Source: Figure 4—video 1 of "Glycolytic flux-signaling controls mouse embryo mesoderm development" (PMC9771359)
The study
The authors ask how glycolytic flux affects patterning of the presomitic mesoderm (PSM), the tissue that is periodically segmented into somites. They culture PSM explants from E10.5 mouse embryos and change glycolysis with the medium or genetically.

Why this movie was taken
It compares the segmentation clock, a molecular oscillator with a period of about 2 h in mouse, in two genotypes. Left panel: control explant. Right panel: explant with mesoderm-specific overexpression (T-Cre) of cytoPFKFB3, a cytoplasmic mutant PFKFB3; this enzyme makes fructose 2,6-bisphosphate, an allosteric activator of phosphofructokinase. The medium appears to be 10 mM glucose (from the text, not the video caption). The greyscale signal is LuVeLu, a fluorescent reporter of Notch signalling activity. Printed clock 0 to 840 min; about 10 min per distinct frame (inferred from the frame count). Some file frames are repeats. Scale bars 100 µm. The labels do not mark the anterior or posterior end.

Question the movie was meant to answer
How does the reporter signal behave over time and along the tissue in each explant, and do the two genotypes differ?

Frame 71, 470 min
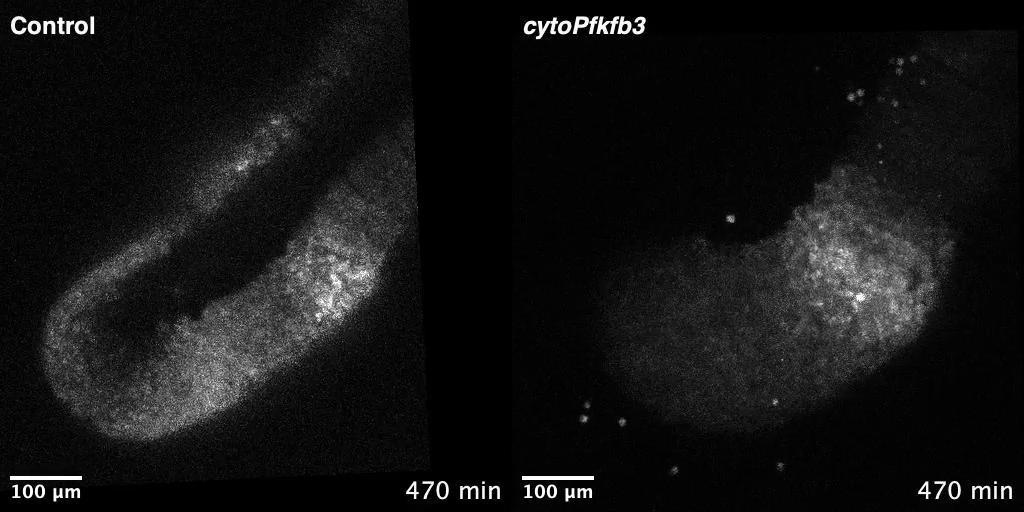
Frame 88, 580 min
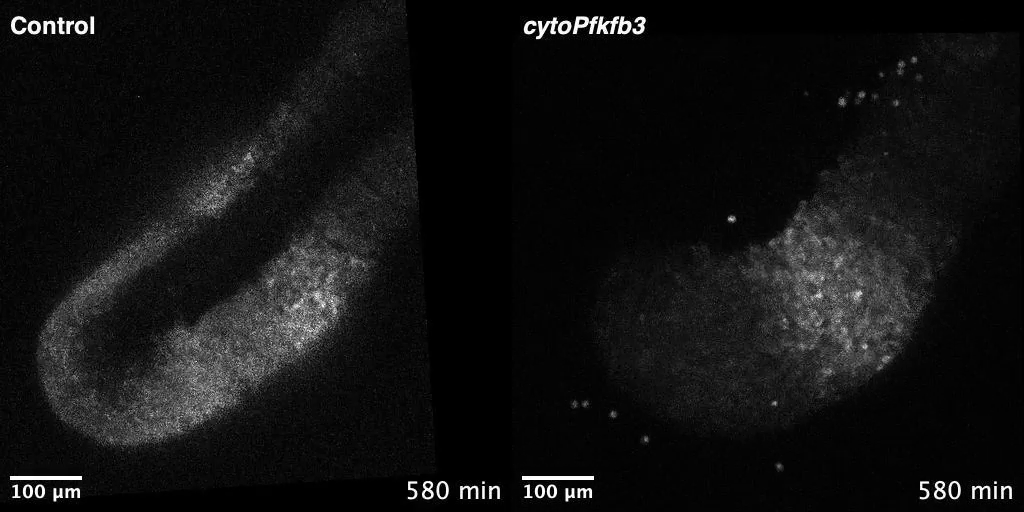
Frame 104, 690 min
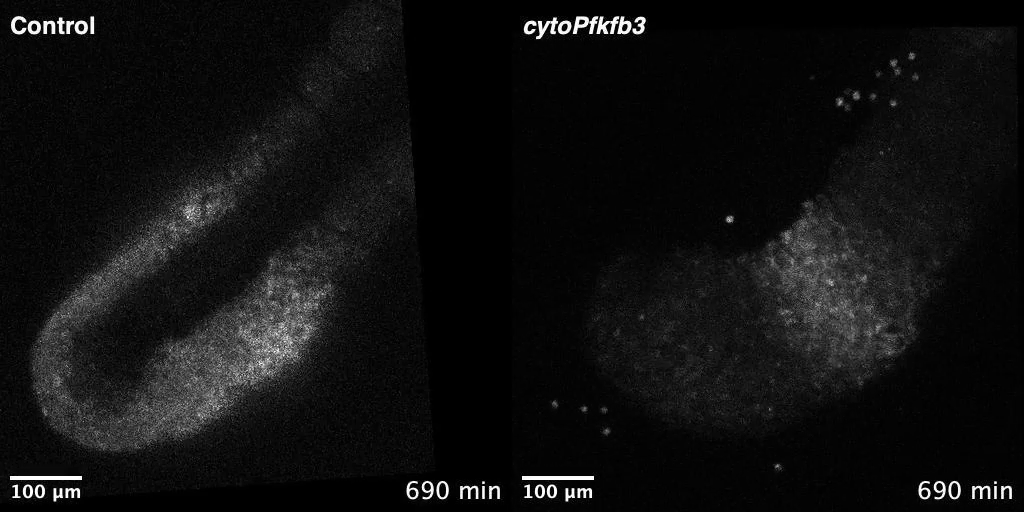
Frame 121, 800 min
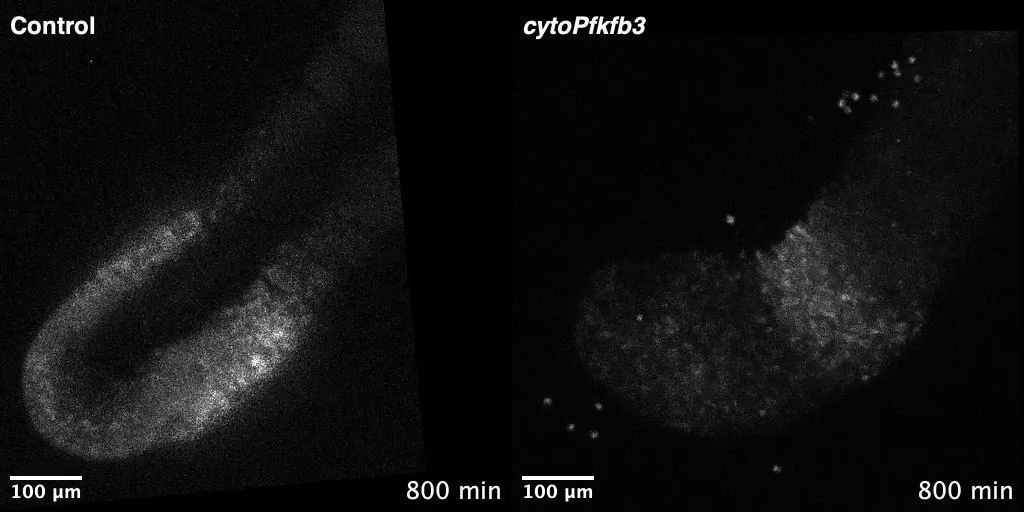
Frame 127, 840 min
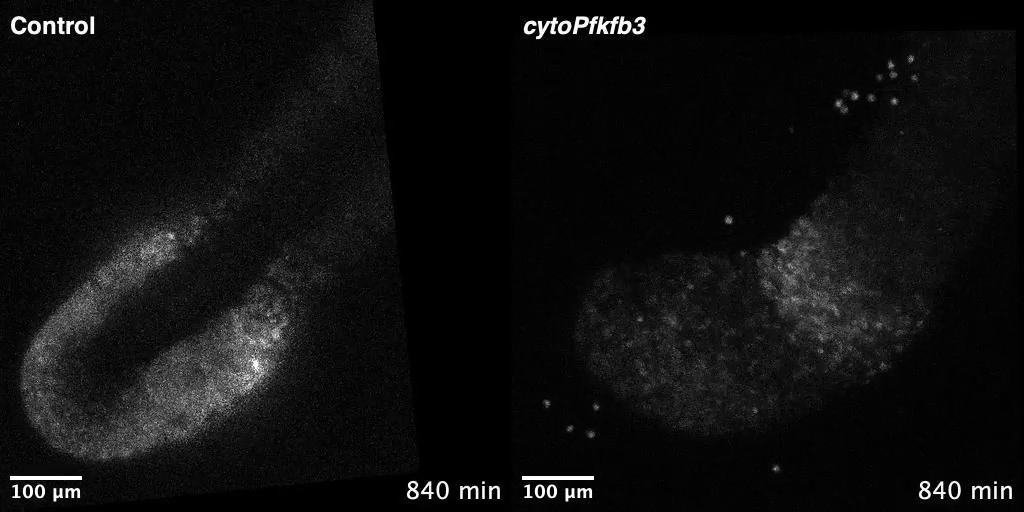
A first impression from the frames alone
Scattered posterior cells regain Notch reporter late, without forming a wave. Frames: the posterior tissue dims almost uniformly for most of the movie. From about 650 min it becomes speckled, with bright cells beside dark ones and no moving front. Knowledge: Notch coupling normally keeps neighbouring PSM cells in phase, and LuVeLu is unstable, so bright cells imply recent promoter activity. Inference: some cells may still cycle out of step, which favours lost synchrony over uniformly silent oscillators. Other options are noisy non-cyclic expression, recovery as glucose runs down, or aberrant differentiation. The simple reading that high flux stops the posterior clock does not predict this late return.

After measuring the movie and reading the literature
Faded tail tissue relights late in patches
In one mouse tail explant with boosted sugar breakdown, the rear tissue whose rhythmic Notch signal had faded partly lit up again after about 11 hours as a patchwork of brighter and darker spots, with no travelling wave; whether those spots are still cycling could not be decided.

First, what is missing: one mutant explant, one control, one image plane or projection of unknown depth, no nuclear or death marker, and only about 170 min after onset. Cause and mechanism are therefore untested.

The observation holds. In the cytoPFKFB3 explant the posterior reporter falls by more than half over eleven hours, with a weak coherent pulse on the way. From about 660 min it partly returns: the mean rises by roughly a third to a half near the tail, the brightest 1% go from 26 to 41 grey levels, and the dark background stays put. Reproducible small-scale structure doubles and the spot count goes from 9 to 46. Onsets spread over about two hours with no front. The bright elements are often clusters rather than single cells. The control shows no late increase, although its tailbud rim is grainy throughout.

The inference that cells still cycle out of step cannot be decided. The pattern does not rebound after about 130 min, which speaks against full-depth cycling at the normal period. But slow (240 min) or half-depth cycling fits about as well as no cycling. Following individual spots gives conflicting answers: only 4 of 40 lose 30% of raw brightness in 90 min, yet about half (20-21 of 40) lose most of their excess over neighbours by 840 min, and 2-6 of 40 dip and recover. Bright-moment selection and tracking slips contribute to that. Silence of all cells is what the late return argues against, if the signal is from living cells.

Artefact remains the main rival. The tissue edge sharpens over the same interval, so focus or shape changed. This is probably not enough: edges were as sharp early on with half the contrast, and coarse features grow more than fine ones. Most speckles are larger and dimmer than debris, though a few may be dying cells.

The passages and figures of the source paper that I examined report only cessation; the smoothed kymograph hides the speckle and the Lfng in situ at 12 h shows no obvious mosaic. The nearest paper opened, PMC4752819, shows single PSM cells cycling without synchrony under Notch inhibition; PMC12448123 shows a slower clock in this same line at lower glucose. What is left as new is a patchy late return in one explant. Z-stacks with nuclear and death markers, from 600 to 1,100 min in several explants, would settle it.

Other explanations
1) Focus, flattening or a different cell layer coming into view, about 23%. For: edge sharpens and the tail tip moves outward during the same interval; control tailbud rim is grainy too. Against: edges were as sharp at 0-120 min (6-7 px) with structure/mean only 0.08; coarse features gain more than fine ones; debris spot size does not shrink. Decisive z-stack missing.
2) Dead or autofluorescent cells as the main source, about 10%. For: debris gathers outside; at least one posterior dot from 650 min is compact; caspase-3-positive cells are common in all explants at 3 h. Against: speckles are larger and dimmer (median half-max area 56-63 px, peak 38-39; n=34 and 46) than debris (30-31 px, 75-78; n=10 and 11). Decisive marker missing.
3) Within real re-expression, out-of-step cycling (first reader): not shown and not excluded. For: spots lose excess over surroundings, and a few dip and recover; PSM cells without Notch synchrony keep cycling (PMC4752819); this line's clock slows by about 20% at 2 mM glucose (PMC12448123). Against: no rebound at about 130 min; only full-depth cycling near that period is disfavoured.
4) Within real re-expression, steady or noisy non-cyclic expression: equally compatible.
5) Recovery as glucose runs down: untested; no coherent wave returns and the anterior domain still fades.
6) Aberrant differentiation after Wnt-target loss: untested, no marker.
7) Noise, copied frames, display scaling: about 7% residual; reproducible structure, constant background and selective regional rise count against it.

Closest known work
Nearest: PMC4752819 (opened by passages): re-aggregated LuVeLu PSM cells under DAPT fail to synchronise while tracked individual cells go on oscillating. Same reporter and the same idea of hidden single-cell activity; differs in that tissue was randomised, Notch was inhibited and cycling was measured.
PMC12448123 (opened by passages): same cytoPFKFB3 line and reporter at 2.0 mM glucose; clock about 20% slower. Differs: no arrest or patchy return in the passages read.
PMC9771359 (source, opened by passages): same movie; reports cessation.
PMC7717904 (one passage): indistinct Notch/Lfng patterns in Fgf4 mutants, and cites uncoordinated Notch signalling on loss of Hes7 or Lfng; fixed embryos.
PMC9340547 (passages): onset of LuVeLu oscillations at gastrulation; other stage.
PMC6078331 (passages): Myc inhibition delays the clock; no mosaic found.
Left as new: only the late patchy reporter return, seen in 1 explant, after a flux-induced fading of the tissue rhythm.

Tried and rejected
My own first claim, that bright spots are steady, is withdrawn: with excess over surroundings 20-21 of 40 lost over half by 840 min, and slow or half-depth cycling fits the lag curve as well as no cycling. The first synthetic control used too little motion and only full-depth cycling, so it overstated the power of the test. Noise, copied frames and contrast left by a fading mean: rejected. Anterior box as contrast control: unusable, debris enters it. A late coherent wave: not seen. Tracking is patch-based (template correlation 0.5-0.7), not nuclear. Ten searches on desynchronisation, Lfng enhancers, neural conversion and glycolysis found no direct match.

